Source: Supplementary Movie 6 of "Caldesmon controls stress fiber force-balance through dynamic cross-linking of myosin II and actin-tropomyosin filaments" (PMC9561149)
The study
The authors study Caldesmon, a protein that binds both actin and myosin II, in cultured human osteosarcoma (U2OS) cells. They compare wild-type cells with CRISPR knockout cells lacking Caldesmon, looking at stress fibers (contractile bundles of actin and myosin II), cell shape, movement and force.

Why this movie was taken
It is the wild-type control, to be compared with a knockout cell filmed the same way. One live cell sits on a circular fibronectin-coated micropattern, which standardises its shape. It was transfected 24 h earlier with GFP-Lifeact, which labels actin filaments (green; the methods section names GFP-tractin, another actin label, for this experiment). The structures of interest are transverse arcs, one class of actin bundle; nothing in the frames marks which bundles these are. No drug is added. Single panel, spinning disk confocal, one frame every 10 s for about 20 min, with the clock printed top left. Scale bar 10 µm.

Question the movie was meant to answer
How do the actin bundles of a wild-type cell behave over 20 min, and do their position, shape or arrangement change?

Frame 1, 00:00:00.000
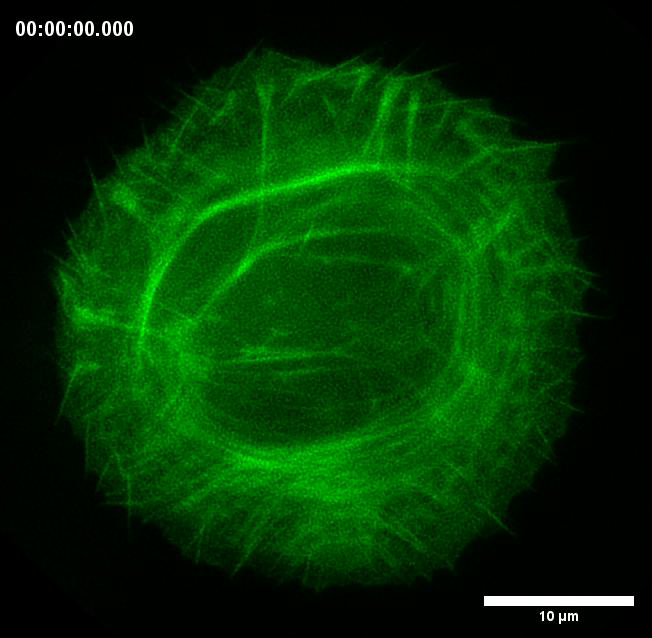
This U2OS cell is spread on a round fibronectin island and carries an actin probe, so the frame shows where filaments are bundled but not myosin II or Caldesmon themselves. In spread cells like this, radial (dorsal) stress fibers are known to grow inward from focal adhesions. Transverse arcs form from actin and myosin II behind the leading edge, run parallel to it, and flow inward as they contract and fuse; because arcs lack adhesions of their own, they pull on the substrate through the radial fibers. Caldesmon binds both actin and myosin II, so it could tune this contraction or hold the bundles together. This wild-type cell gives the normal behaviour.

The network is already assembled but uneven. On one side a single thick, probably mature arc sweeps around the actin-poor centre, with a thinner one inside it. A radial fiber, broad at its peripheral, presumably adhesive end, crosses the thick arc and meets the inner one where that arc bends, suggesting that they are coupled and under tension. The opposite side instead holds many fine, closely packed arcs. Thin bundles span the centre, and short spikes, probably filopodia or retraction fibers, fringe the edge. One frame cannot show whether the arcs are moving.

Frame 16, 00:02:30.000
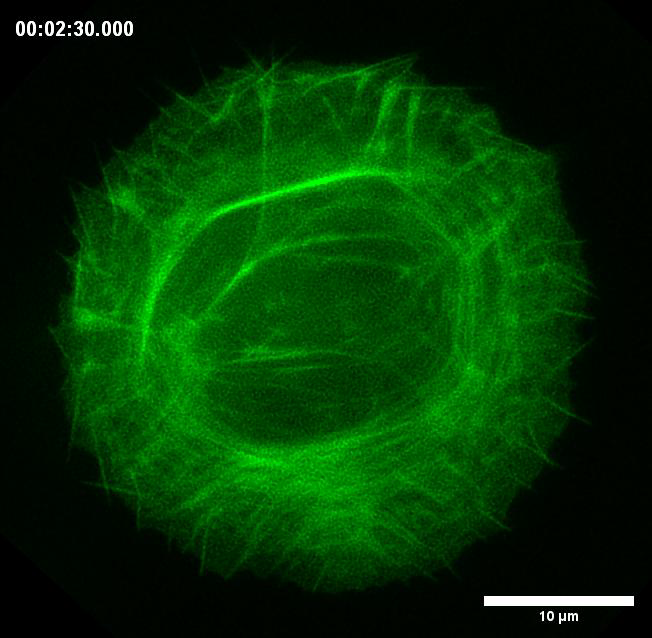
The thick arc is creeping centripetally, as expected of an actin-myosin II bundle under tension. Its upper span moves inward by 0.2-0.3 µm in 2.5 min, its flank by about 0.2 µm, and the inner arc's upper part shifts by a similar amount, while the outer ends of the radial fibers and the thin central bundles barely move. This is therefore movement within the cell rather than drift, with the adhesions probably holding firm.

The thick arc also straightens between two bends, and the bend farther along lies where radial fibers meet it. Myosin II is probably shortening or tensing the arc against these anchors, though the probe cannot show force. Outside its shoulder, where the curved flank meets the upper span, a patch of diffuse actin brightens, perhaps filaments being gathered into the bundle.

The finely bundled side keeps its overall arrangement. The edge is faster: parts of the lamella beside the flank and the upper span withdraw by 0.5-0.8 µm while the edge outside the shoulder advances by about as much, and its spikes bend and cross within minutes.

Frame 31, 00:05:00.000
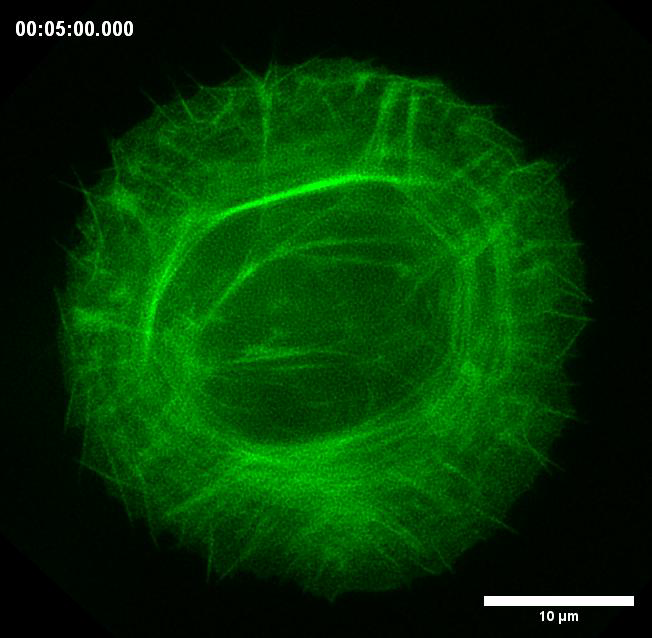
The thick arc keeps moving inward at about the same slow pace, 0.2-0.3 µm along its upper span and flank, and the inner arc's upper part follows. The broad outer ends of the radial fibers stay put, so the contractile bundles still seem to be drawn centripetally against a fixed adhesive rim. Fine actin in the lamella moves faster, about 0.2 µm/min near the edge and slowing toward the arcs, as expected if filaments made at the rim feed the bundles.

The clearest change is at the thick arc's shoulder. From about 4 min its smooth bend sharpens into a corner, because actin becomes concentrated in an outer strand while a fainter inner strand keeps the curved path. Thin strands from the rim reach the corner, so a tether is probably holding the outer strand there.

The radial fiber that crossed the thick arc dims between the two arcs; that segment may be losing filaments or leaving the focal plane. A thin, straight strand becomes clearer between the inner arc's bend and the thick arc, probably a fine bundle pulled taut. On the opposite flank, fine arcs resolve into distinct parallel bundles, and the outer ones move inward by about half a micrometre, consistent with myosin II gathering filaments.

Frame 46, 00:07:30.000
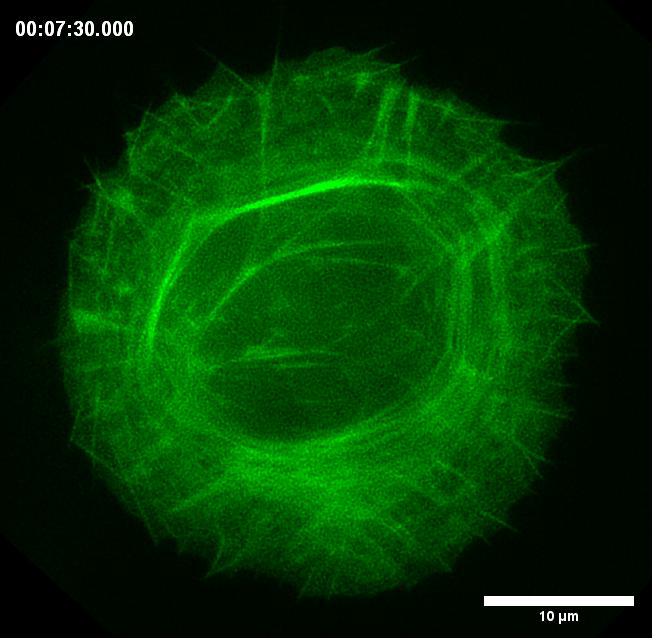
The contractile network continues its slow centripetal creep, less along the thick arc's upper span (0.1-0.2 µm) than along its flank (nearly 0.3 µm). The inner arc's upper part keeps pace with the upper span, so the gap between the two hardly changes. On the opposite flank the outer bundles move inward by about half a micrometre and close on the inner ones.

The thick arc's shoulder keeps its corner, and a narrow dark gap now separates the outer strand that runs to it from the inner strand that curves past. The arc therefore behaves locally as strands with different paths, the outer one probably held by thin radial strands that reach it from the rim. The probe cannot distinguish this from actin being exchanged between neighbouring bundles.

The radial fiber's inner segment remains faintly traceable to the inner arc, weakening my suggestion that it was losing filaments. Farther out, a faint arc crossing the paired radial fibers becomes clearer, possibly the next arc assembling. The edge beside the shoulder withdraws by up to half a micrometre and the edge between the radial fibers advances by about as much, while the fibers' outer ends hold.

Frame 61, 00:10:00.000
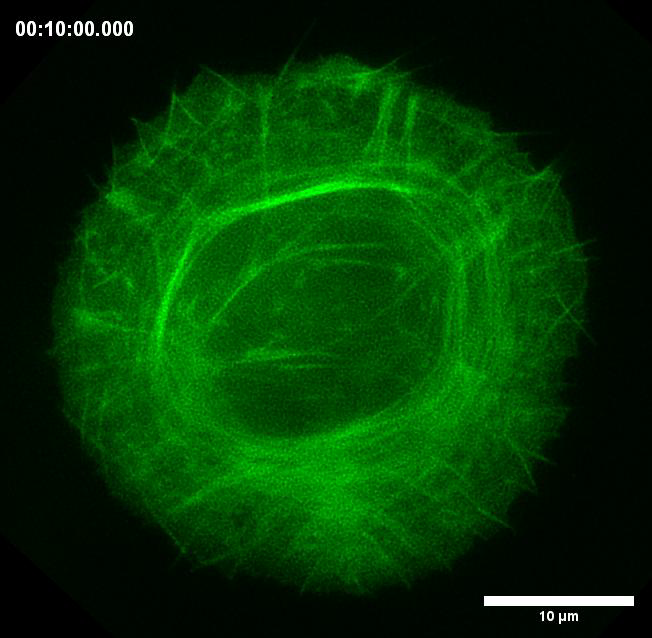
The contractile ring is now tightening from several sides, fastest along the thick arc's curved flank. The flank moves inward by about half a micrometre, nearly twice as far as in the interval before, while the upper span gains only 0.1-0.2 µm; the finely bundled side opposite also advances, so the actin-poor centre shrinks. The radial fibers' outer ends stay in place, arguing against drift.

The shoulder keeps both its paths. The outer strand dims close to the corner and fine strands fan out from there toward the rim, so the corner looks blunter, while the inner strand still curves smoothly past it. The load on the tether is probably now shared among several strands rather than released; filament exchange between neighbouring bundles could also do this.

Outside the upper span, the faint arc crossing the paired radial fibers becomes easier to follow, now running more than a micrometre outside the thick arc, consistent with a new arc approaching it. Beyond the flank, the lamella advances by about half a micrometre while the arc moves inward, so edge protrusion and centripetal bundle movement occur together, perhaps with actin polymerization pushing the membrane outward.

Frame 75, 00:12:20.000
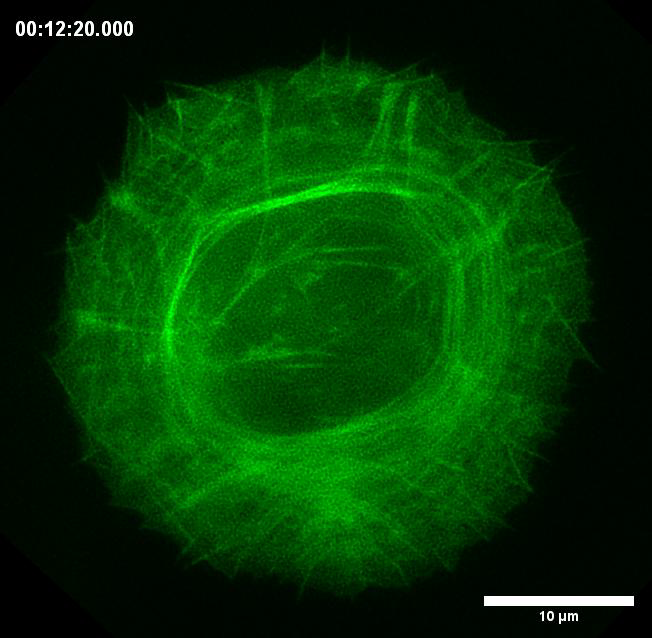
The thick arc is still being drawn inward mainly along its curved flank, which advances about half a micrometre while its upper span gains 0.1-0.2 µm. The flank's lower end, which had stopped short among diffuse actin, now begins to continue along the inner border of the ring, so the arc is probably merging with the bundles beyond it. The radial fiber to the flank shows more clearly from its stationary outer end to a slight bend in the arc, as expected of a tether loaded by arc contraction, although sharper focus could also make it clearer.

At the shoulder the outer strand still runs to the corner, where a strand from the rim meets it, and the inner strand cuts across. Beyond the upper span, the faint outer arc sharpens into a distinct bundle parallel to the thick arc. The inner arc's lower leg has thinned into a narrow, straight strand.

In the actin-poor centre, a small star-shaped actin cluster appears within the first minute or so and grows arms. It is probably local assembly in the cell cortex; similar stars are known in other adhering cells (PMC5316839). Beside the flank, the lamella withdraws by about 0.4 µm, so its protrusion was temporary.

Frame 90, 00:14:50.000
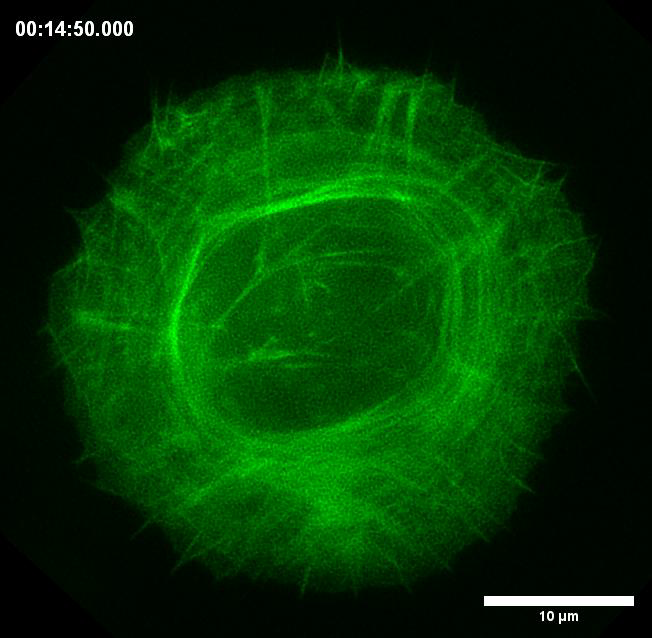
The thick arc now tightens more evenly: its flank slows to about 0.3 µm while its upper span speeds up to 0.2-0.4 µm, and the radial fibers' outer ends stay put. The flank's lower end has strengthened into a continuous curve with the rest of the ring. The shoulder's two strands now enclose a clear small triangle, one running out to the corner and the other curving across inside it. Outer filaments are probably still tethered toward the rim while inner ones take a shorter, tension-favoured path.

Beyond the upper span, the outer arc edges inward a little faster than the thick arc and brightens but remains distinct, so joining is incomplete. Farther out, a diffuse actin band across the lamella becomes more continuous and also creeps inward, possibly an early arc. The radial fiber's inner segment is clear again down to the inner arc's bend, arguing against its disassembly; the earlier dimming probably reflected focus or probe signal.

The central actin star lengthens its arms, and the opposite flank's outer bundles also move inward. The edge near the shoulder withdraws by about 0.5 µm, whereas the lamella beside the flank re-advances by about 0.7 µm, so edge cycling remains local.

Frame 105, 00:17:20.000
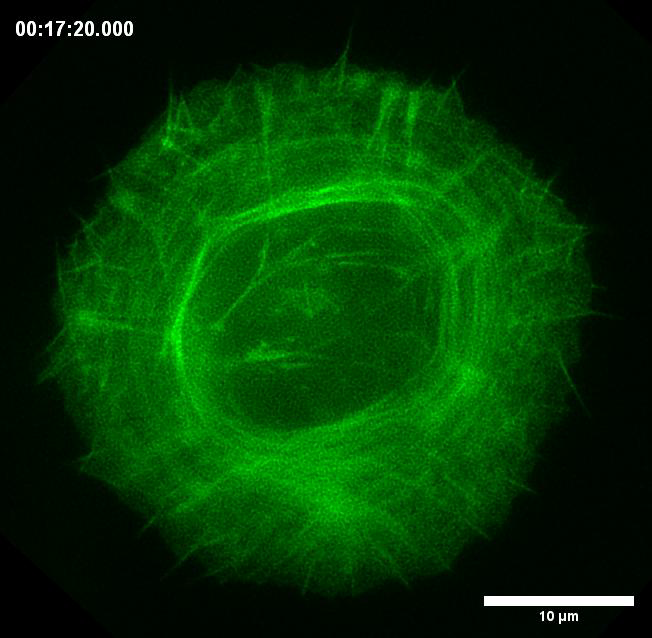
The cell seems to be building a new arc behind those already moving inward. The diffuse actin band in the lamella has condensed into a narrower, continuous curve that crosses the radial fibers, parallel to the thick arc, and it is itself moving inward at 0.15-0.2 µm/min. This strengthens my suggestion of an early arc, probably filaments being gathered and aligned by myosin II.

The thick arc's upper span moves inward by 0.2-0.3 µm. The outer arc has closed to within about a micrometre of it and is now about as bright, so much of this span looks double. The flank advances about as far, except where its radial fiber meets it: there it lags and bends, with strands splaying at the junction, as expected if a tether is loaded.

The shoulder's triangle persists. In the centre, the oblique strand from the inner arc's bend loses its outer half at about 17 min, and the stub ends in a new bright actin spot; the strand has probably broken or detached, though leaving the focal plane is possible. The actin star spreads into a broader web. Near the flank's radial fiber the edge withdraws by 0.3-0.4 µm while parts of the top edge advance by as much.

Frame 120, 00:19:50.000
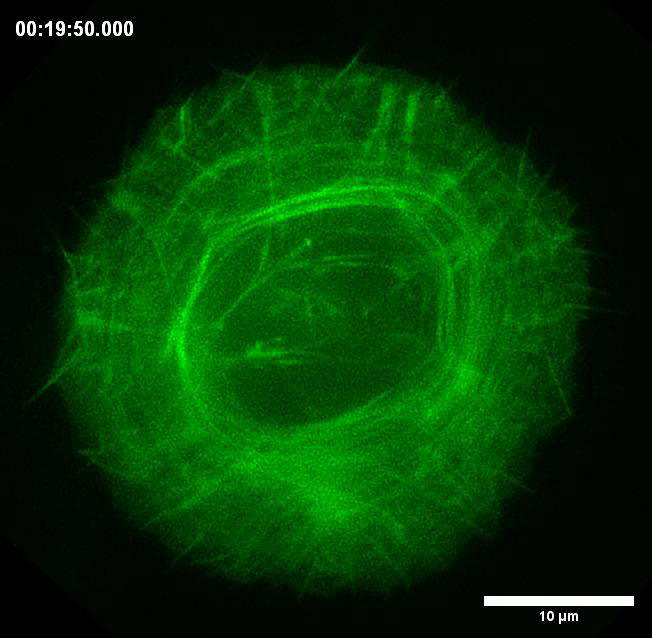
The new arc is maturing and becoming mechanically coupled. Its narrow curve is now more distinct and extends farther around toward the flank, and it has moved inward by another 0.4-0.5 µm. It kinks where a thin strand from the rim meets it, as expected if the strand resists its inward pull. Myosin II is probably aligning and tensing these filaments, though it is not labelled here.

The thick arc's flank moves inward by about 0.3 µm and its shoulder by slightly more. Along the upper span, two main lines run parallel, under a micrometre apart over much of its length: the inner one is the former thick arc, and the outer one, now the brighter, is probably the arc that approached from outside. The arcs are therefore closely apposed, with actin perhaps passing between them, but not fully fused. The radial fiber to the flank dims near the arc but keeps its peripheral end.

The oblique central strand does not regain its outer half, and the spot at its tip brightens, favouring a real break. Beside the flank, the lamella withdraws by 0.2-0.4 µm, leaving probable retraction fibers. Over 20 min, this wild-type cell keeps its ring-like arrangement while arcs creep centripetally, change shape and are replenished from the lamella.

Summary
The cell carries a ring of actin bundles around an actin-poor centre, with radial fibers running to the rim. In other work, arcs form behind the leading edge, flow inward with myosin II, fuse into thicker bundles and pull on adhesions through radial fibers (PMC4714978). Here actin flows centripetally on all sides, about 0.2 µm/min near the edge, 0.1 µm/min at the arcs and less toward the centre, with no measurable rotation. From 0 to 19:50 the thick arc crept inward about 2.5 µm along its flank and 1.4-2.2 µm along its upper span. Bundles on the other sides moved 1-2.5 µm, the outer ones farthest. Radial fibers' outer ends and short central bundles held their places, so this was not drift.

The thick arc's shoulder sharpened into a corner by about 5:00 as it split into an outer strand, probably tethered toward the rim, and a smoother inner one; the two enclosed a clear triangle by 14:50. From about 11:00 the flank also ran on into the rest of the ring. A diffuse lamellar band condensed into a new arc by 17:20 and was distinct at 19:50. The edge advanced and withdrew locally without lasting change in overall spread.

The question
The wild-type bundles stay in one recognisable ring, but they are not static: they move inward, change shape, draw together or part as strands, and are replenished from the lamella. The position changes are clear when 0, 10:00 and 19:50 are compared; shape changes show best at 5:00, 7:30 and 14:50, and new arc assembly from 14:50 to 19:50.

For this cell, the movie answers the descriptive question clearly. It answers the wider one only partly. This is one cell, arcs are identified by shape and behaviour, and neither myosin II, adhesions nor force is shown. In the paper's matching knockout movie, also one cell, actin moves inward three to five times more slowly over the outer 9 µm, which suggests but cannot prove that Caldesmon supports the flow.

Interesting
1. The outer arc closes from about 1.4 to under 1 µm from the thick arc and becomes the brighter line, yet the two stay separate. Arcs may exchange filaments before they fuse. The approach and brightening are clear; exchange is a guess. Imaging myosin II and alpha-actinin together, with photoactivated actin in one arc, would test it.

2. The centre remodels too. The inner arc's leg thins, a star-shaped actin cluster forms after 10:00, and an oblique strand loses its outer half at about 17:00, leaving a bright spot. The strand may have broken under tension and the star may be local cortical assembly. These events are clear, their causes not, because focus could contribute. Z-stacks with myosin II and nuclear markers would help.

3. The ring is asymmetric despite a round pattern: one side has a thick arc and the others many fine bundles, although inward flow is similar all round. Residual polarity or uneven adhesion could cause this. The asymmetry is clear here, its cause unknown. Averaging many cells with paxillin and traction maps would test both.

